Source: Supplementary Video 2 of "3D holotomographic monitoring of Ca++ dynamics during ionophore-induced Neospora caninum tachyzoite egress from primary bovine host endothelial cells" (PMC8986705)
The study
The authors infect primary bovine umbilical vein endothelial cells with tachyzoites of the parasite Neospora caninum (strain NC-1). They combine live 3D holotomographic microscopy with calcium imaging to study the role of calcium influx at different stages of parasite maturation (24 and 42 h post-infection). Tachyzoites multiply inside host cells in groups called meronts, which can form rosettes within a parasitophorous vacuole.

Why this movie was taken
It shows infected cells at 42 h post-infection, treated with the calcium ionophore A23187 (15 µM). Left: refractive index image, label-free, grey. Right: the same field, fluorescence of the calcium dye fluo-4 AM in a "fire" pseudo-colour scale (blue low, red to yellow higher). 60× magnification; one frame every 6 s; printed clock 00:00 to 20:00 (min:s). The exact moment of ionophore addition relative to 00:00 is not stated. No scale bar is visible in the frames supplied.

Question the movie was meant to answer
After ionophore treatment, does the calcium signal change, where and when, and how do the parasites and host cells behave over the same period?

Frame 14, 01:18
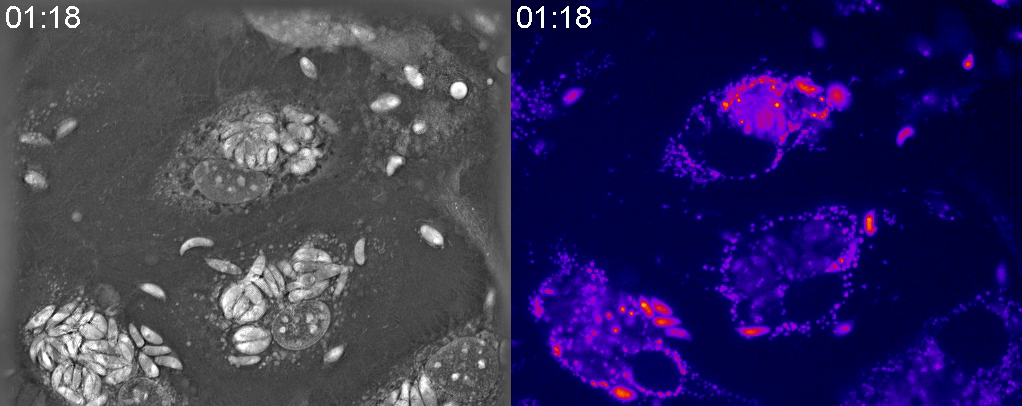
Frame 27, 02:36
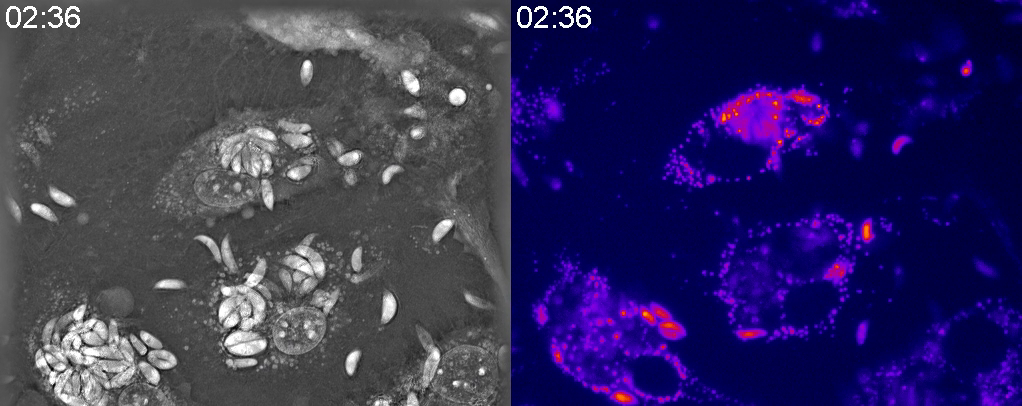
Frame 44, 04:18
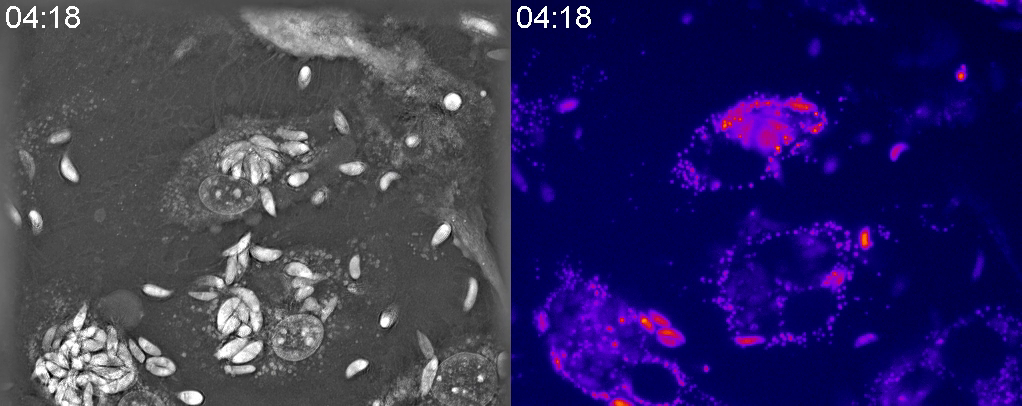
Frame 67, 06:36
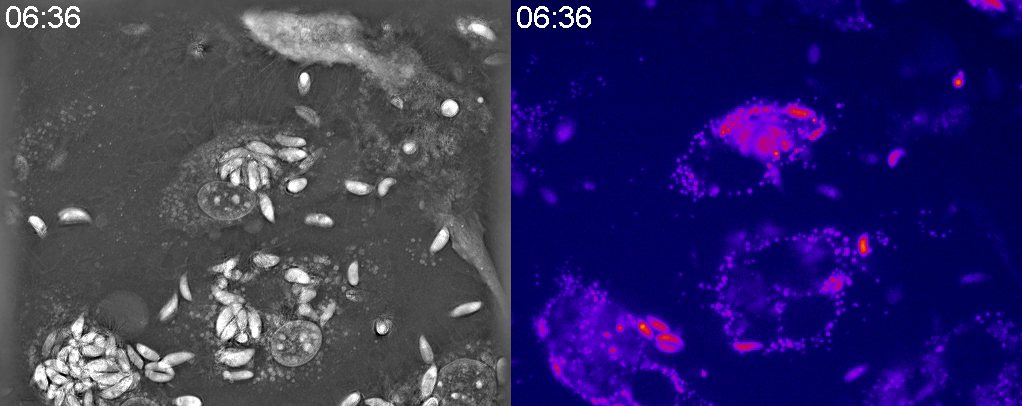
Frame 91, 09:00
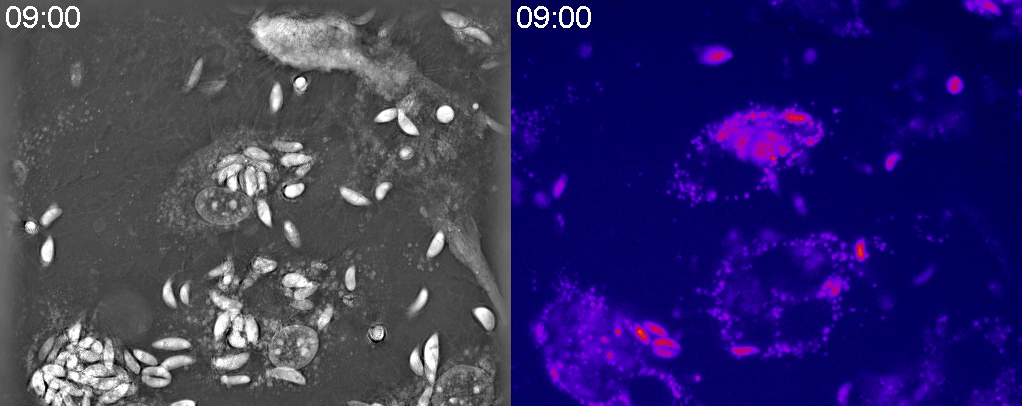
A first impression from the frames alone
Loosened tachyzoites splay like petals but stay joined at one pole. Seen: after the groups lose their smooth outline, the upper rosette's parasites remain a fan, with a broad diffuse fluo-4 patch strongest at its base, and in the middle host some tachyzoites swing their free ends while their bases stay put for minutes. Established: in Toxoplasma, tachyzoites of one vacuole are connected at the basal pole through a residual body that allows content exchange. Inference: a persistent basal connection could physically gate egress after the vacuole opens, explaining one-at-a-time exit, and could let calcium or dye equalise among sisters.

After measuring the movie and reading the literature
Some parasite rosettes loosen but stay a fan
After a calcium drug, one rosette of the cattle parasite Neospora kept the fan shape it already had, and two parasites in a neighbouring cell pivoted about one end, but nothing here shows that a link between rear ends held them back.

What could not be tested comes first. No parasite pole, residual body or membrane is labelled, so these movies cannot say which ends are joined or whether a link delays exit.

Neospora tachyzoites divide into rosettes. The first reader saw the upper rosette stay a fan after ionophore, with calcium signal strongest at its base, and some parasites in the middle host swinging about a fixed end.

The fan is there, in the one upper rosette, but from frame 1. It is inherited architecture. Base-to-tip distance did not grow at seven frames read by hand (37 px to 30 px). Against a wholly still fan, its area rose briefly at frame 20 and image change was larger near the tips than at the base. My patch tracker saw little tip motion, but it works in whole pixels and had no positive control, so I give it little weight.

Two cells of the middle host pivot by eye: one early, with no visible attachment to the group, and one from frame 129, clear for about four minutes and blurred later. Automatic following failed and did not confirm a fixed base.

The calcium clue is not supported. The panels are offset by about 29 px. Once aligned, the fluo-4 peak lay 0.3-0.5 of the way from base to tip in 7 of 7 frames of this rosette, with the base at 66-78% of peak. The alignment is modest and the signal blurred. Exchange between sisters remains untested.

Other movies pull both ways. In ESM 4, one rosette shows a small central body from which two or three parasites part by frame 18, and another stays radial to at least frame 30; both suit a basal link. But one star of about five parasites, with changing members over about 150 s, has its node a parasite length from the old centre, and a cell enters leading-end first, which suits front-end contact. At 24 h, 2 of 2 zoomed groups round up and do not leave.

The paper reports rosette breakdown and motility; I found no lasting join in its figures or the text read. In Toxoplasma, links to the residual body last until egress, while the connecting F-actin collapses 10-60 s after ionophore (PMC5375643). What is left as new is small: an unlabelled description in Neospora. I put leftover architecture with mixed contacts at about 55% and a rear tether gating exit at about 10%.

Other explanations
1. Persistent basal tether that gates exit (about 10%). For: in 1 ESM 4 rosette a small round body lies at the old centre with two or three tachyzoites ending on it at frames 13-17, and they part from it by frame 18; the second ESM 4 rosette zoomed still looks radial at frame 30, about 100 s after it begins opening; PMC5375643 states that membrane connections to the residual body persist until host lysis and egress. Against: in the same paper the F-actin network collapses 10-60 s after ionophore, before motility, and the residual body is left behind. No link was seen to precede or limit exit as a counted series.
2. Front-end contact at an exit point or debris (about 15%). For: in 1 ESM 4 star the node lies about one parasite length from the old centre, and one cell moves in with its leading end reaching it at frames 12-16. Against: one star, membership changes, polarity inferred from movement, overlaps followed by eye.
3. Vacuole or host membrane still holding the group (about 10%). For: 24 h groups round up in a smooth outline (2 of 2). Against: the upper rosette loses its smooth outline; but the membrane is not visible, so loss of outline is not proof of rupture.
4. Overlap or focus making cells look joined (about 10%). For: crowded cells, blur at frames 172-192. Against: cell 2 is clear for about 4 min.
5. Calcium or dye equalising through the base: untested. The supporting clue, a patch strongest at the base, is not found in 7 of 7 frames; that does not disprove exchange.

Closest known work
Nearest, PMC5375643 (opened, passages and one section): in Toxoplasma, parasites of a vacuole are joined through the residual body and an F-actin network; after ionophore the network collapses in 10-60 s, before egress, and the residual body stays behind. Same: rosettes, ionophore, central body. Differs: species, F-actin label, no parasites held for minutes in what I read. Left as new: only an unlabelled description in Neospora of one retained fan, two pivoting cells and one star.
PMC6372287 (opened, passages): FRM3 actin in the residual body maintains communication; without it no rosettes form. Differs: not about held parasites after opening.
PMC6785269 (opened, passages): parasites stay connected although the normal residual body and rosette are lost. Differs: CAP mutant, intracellular stage.
PMC5477499, PMC6147133, PMC9113570: search openings only, not opened.

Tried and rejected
Corrected from my first version: (a) I wrote that most ESM 4 rosettes disperse within a minute; that was not counted, and 1 of 2 zoomed rosettes stays radial longer. (b) I wrote that a cell swings for 72 frames; it is clear only for about 40. (c) The panel offset is a whole-image correlation, not landmarks. (d) Searches used were eight, not seven. (e) The patch tracker is now weak evidence only: whole-pixel steps, zero lateral change, no positive control.
Rejected: whole-frame phase correlation for drift, which disagrees with the local track; angle follower after frame 139; frame-change boxes as proof of swing, reported because they go against a still fan; thresholded area, which depends on contrast. No search opening described post-opening basal tethering; eight title-and-abstract searches are a limited test.

